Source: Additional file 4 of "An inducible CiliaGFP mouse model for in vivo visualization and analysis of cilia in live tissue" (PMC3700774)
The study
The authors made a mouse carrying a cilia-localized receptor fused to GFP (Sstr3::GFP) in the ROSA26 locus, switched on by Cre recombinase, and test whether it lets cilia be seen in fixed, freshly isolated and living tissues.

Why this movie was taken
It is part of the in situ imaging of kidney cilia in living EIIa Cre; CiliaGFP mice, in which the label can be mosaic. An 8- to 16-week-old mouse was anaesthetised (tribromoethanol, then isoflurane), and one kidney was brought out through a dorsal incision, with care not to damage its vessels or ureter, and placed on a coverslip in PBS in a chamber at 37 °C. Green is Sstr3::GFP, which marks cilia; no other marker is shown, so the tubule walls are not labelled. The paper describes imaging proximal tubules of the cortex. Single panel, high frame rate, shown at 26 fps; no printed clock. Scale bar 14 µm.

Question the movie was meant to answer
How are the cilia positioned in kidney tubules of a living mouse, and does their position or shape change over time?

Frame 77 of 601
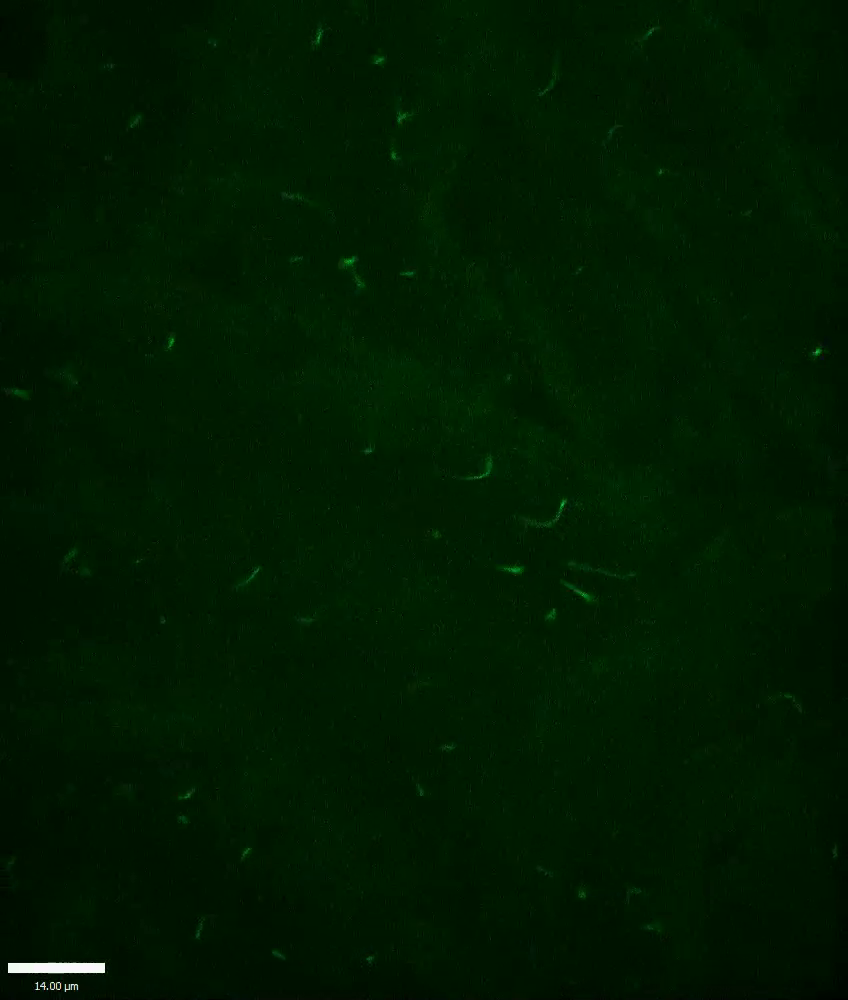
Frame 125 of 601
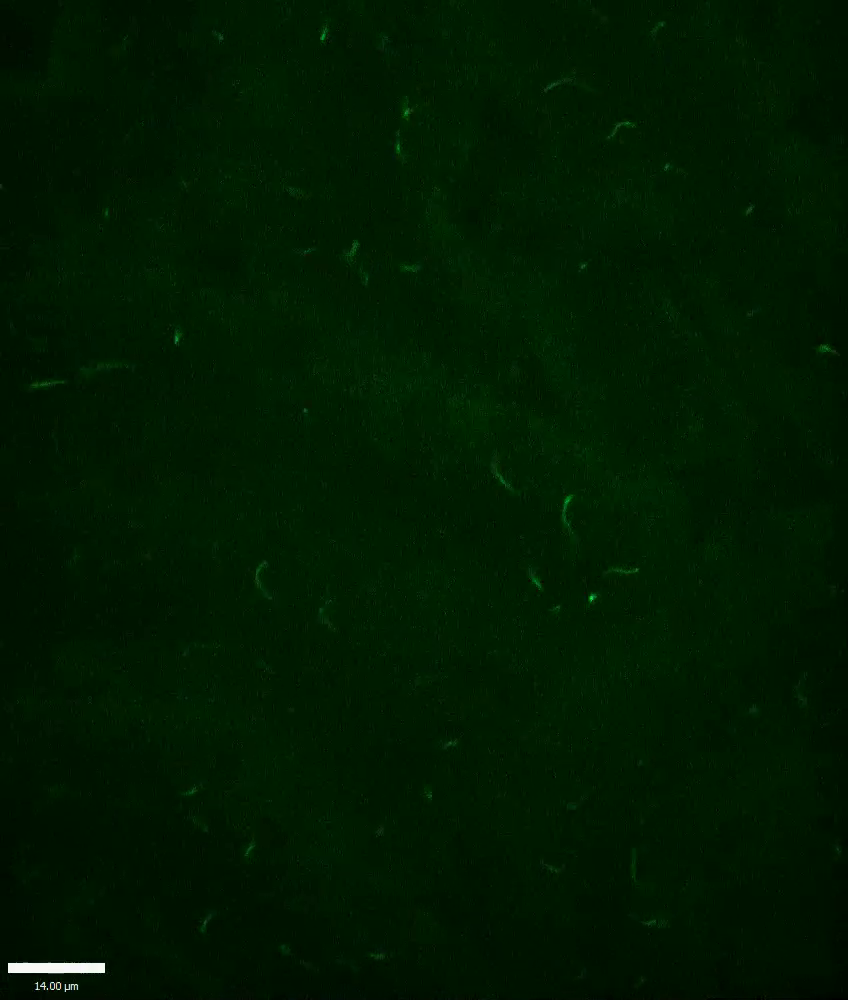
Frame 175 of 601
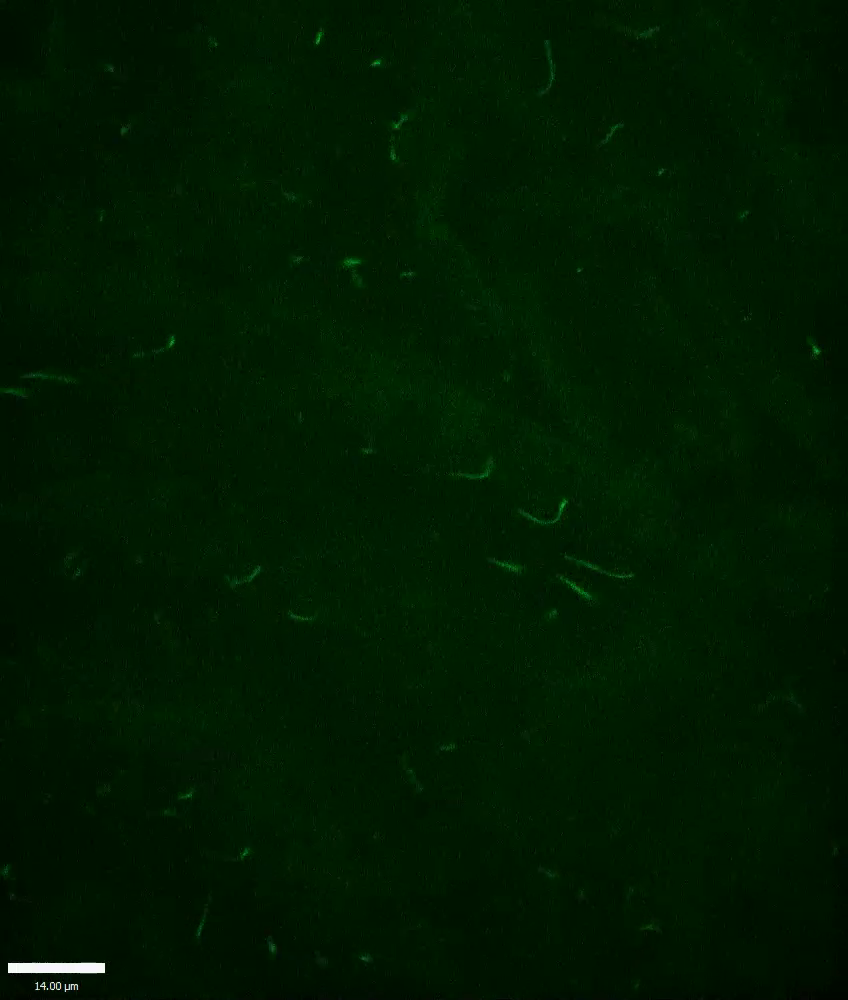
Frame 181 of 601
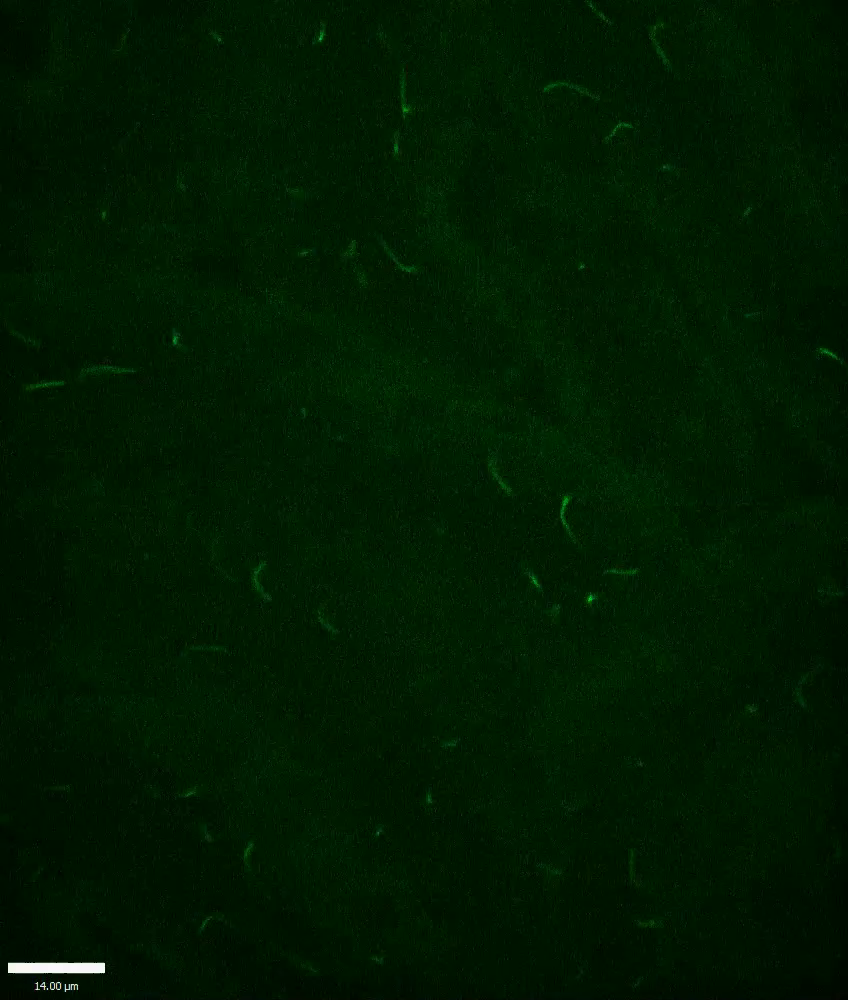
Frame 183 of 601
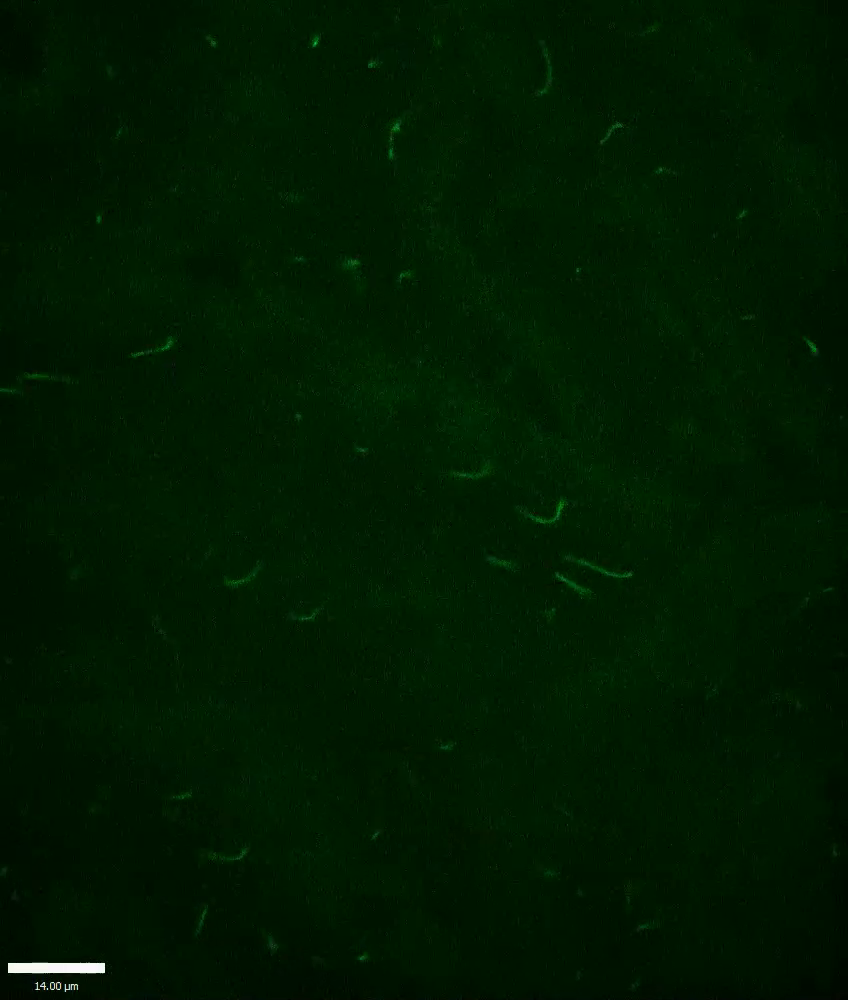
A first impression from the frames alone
The proximal segment behaves like a stiff post with the bend concentrated about 3 µm above it. Seen: in the J phase (69, 155, 183, 289, 313, 497, 583) the first 2–4 µm keeps nearly the same direction as in the bow while the distal part swings past a right angle, leaving a localised bend. Established: axonemal structure can change along a primary cilium, and proximal tubules have a brush border. Inference: a uniform rod anchored at its base should bend most at the anchor, so a bend set some way up suggests a stiffer proximal axoneme, shelter among microvilli, or slow fluid near the wall. The bend height could report brush-border height. Projection can exaggerate the angle.

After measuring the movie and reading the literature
Some kidney cilia bend above a steady base
In a living mouse kidney, one swaying cilium keeps its lowest two micrometres still while the rest swings through more than 100 degrees, and three of six others measured also bend clearly above their base, as the authors had already reported and pictured.

What cannot be tested comes first. The movie labels only cilia, in one plane, so it cannot say whether a steady base is stiff, buried, or sheltered by the brush border. And the first reader's claim covers a pair of cilia; it holds for one of them.

In the strongly bent cilium the stump is real. Over 292 traced frames the lowest 2 µm points the same way, within 5 degrees, at both ends of the swing, while the direction differs by 96 degrees at 4 µm and 140 degrees at 6 µm. The sharpest bend stays near 3.75 µm in both phases. It is a curve about 2.5 µm wide rather than a hinge. The partner already varies by 44 degrees at 1 µm and bends most near 2 µm.

Because much of the field moves together, I averaged all frames in each phase and looked at more cilia. Of 13 candidates, 7 could be used. In 4 of 7 the bend lay at 3.0-4.5 µm; in 3 of 7 at 1.75-2.25 µm. Simulated uniform rods held at their visible base, blurred and traced the same way, peak at 1.5-2 µm. So 4 of 7 exceed a plain rod and 3 of 7 do not. In the non-oscillating movie one hooked cilium kept its bend in place at 6 of 8 times; that movie has no scale.

For the cause I compared models on the first cilium. Holding the lowest 2.5 µm of a uniform rod cuts the misfit in the strongly bent phase from 14.9 to 5.0 degrees; in the milder phase the gain is small, 5.3 to 3.0 at best. But a proximal part 30 times stiffer fits equally well, at 4.7 and 3.8 degrees. A 3-fold or 10-fold step fits the strong phase worse. I favour a held or sheltered base, since it needs no large step in stiffness and Fig. 4B draws the label starting below the tubule wall with the bend just inside the lumen. That is inference, and reading the bend as brush-border height is a further untested step.

The finding itself is in the paper. Its text says most cilia bend 'at a regular and specific point above the base' and lists causes, and Fig. 4B pictures the steady base with the swinging distal part. Hinged or kinked bending under flow was reported earlier (PMC3555858). What is left is modest: a measured, stable bend height in one cilium and a count of 4 in 7. Three-dimensional traces with brush-border and basal-body labels would decide between shelter and stiffness.

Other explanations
1. Intrinsically stiffer proximal axoneme (about 25%). Tested: 30-fold to 2.5 µm fits as well as a held piece; 10-fold is worse in J (8.6) and 3-fold no better than a plain rod (15.6), while the bow alone prefers 3-fold (2.5). Not excluded; it needs a very large stiffness step. PMC7105448 regards the axoneme as essentially uniform along its length.
2. Uniform cantilever held at its visible base (about 10% for A). Disfavoured for A by peak position and J fit; it remains adequate for B, F and G, so it may be right for some cilia.
3. Molecular weak point named by the paper: transition zone, inversin compartment, ciliary pocket (about 8%). Not tested, no marker.
4. Projection or tracing artefact (about 7%). A tilted base looks shorter rather than longer; bending along the optical axis would be missed. Smoothing hides bending in the first ~0.75-1 µm. Out-of-focus bases could explain the low peaks of B and the spread among cilia.

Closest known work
PMC3700774 (source, opened): nearest; same raised bend over a steady base and same swing. Left as new: only the arc-length measurement, the stable height in A, and the count of 4 of 7.
PMC3555858 (opened, abstract only): primary cilia under flow in 3D; smooth, rigid-rotation and 'hinged or kinked' bending, attributed to axoneme and basal anchorage; no in vivo tubule or brush border in the abstract.
PMC4736039 (opened, passages): SSTR3-GFP cilia under flow, separate shaft and base stiffness, pivot 0.81 µm below the membrane; there the base rotates.
PMC7105448 (opened, passages): optical-trap mechanics of cultured cilia; not simple cantilevers; spatially varying rigidity did not explain its data.
Searches on brush-border shelter and in vivo bend profiles gave nothing closer.

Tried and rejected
Repeated frames: none. Tip cut-off by my first boxes: found, re-traced, conclusion for A and B unchanged. Tracing bias: tested on simulated rods and a post. Wandering bend height in A: rejected. Partner B as a post: not supported. My earlier claim that a stiffer axoneme is not needed is narrowed: the two models cannot be separated. A shared stem direction below 1.5 µm was not used as evidence, because smoothing gives plain rods a partly straight end. S3 in micrometres: dropped, no scale bar found. S5 not quantified.

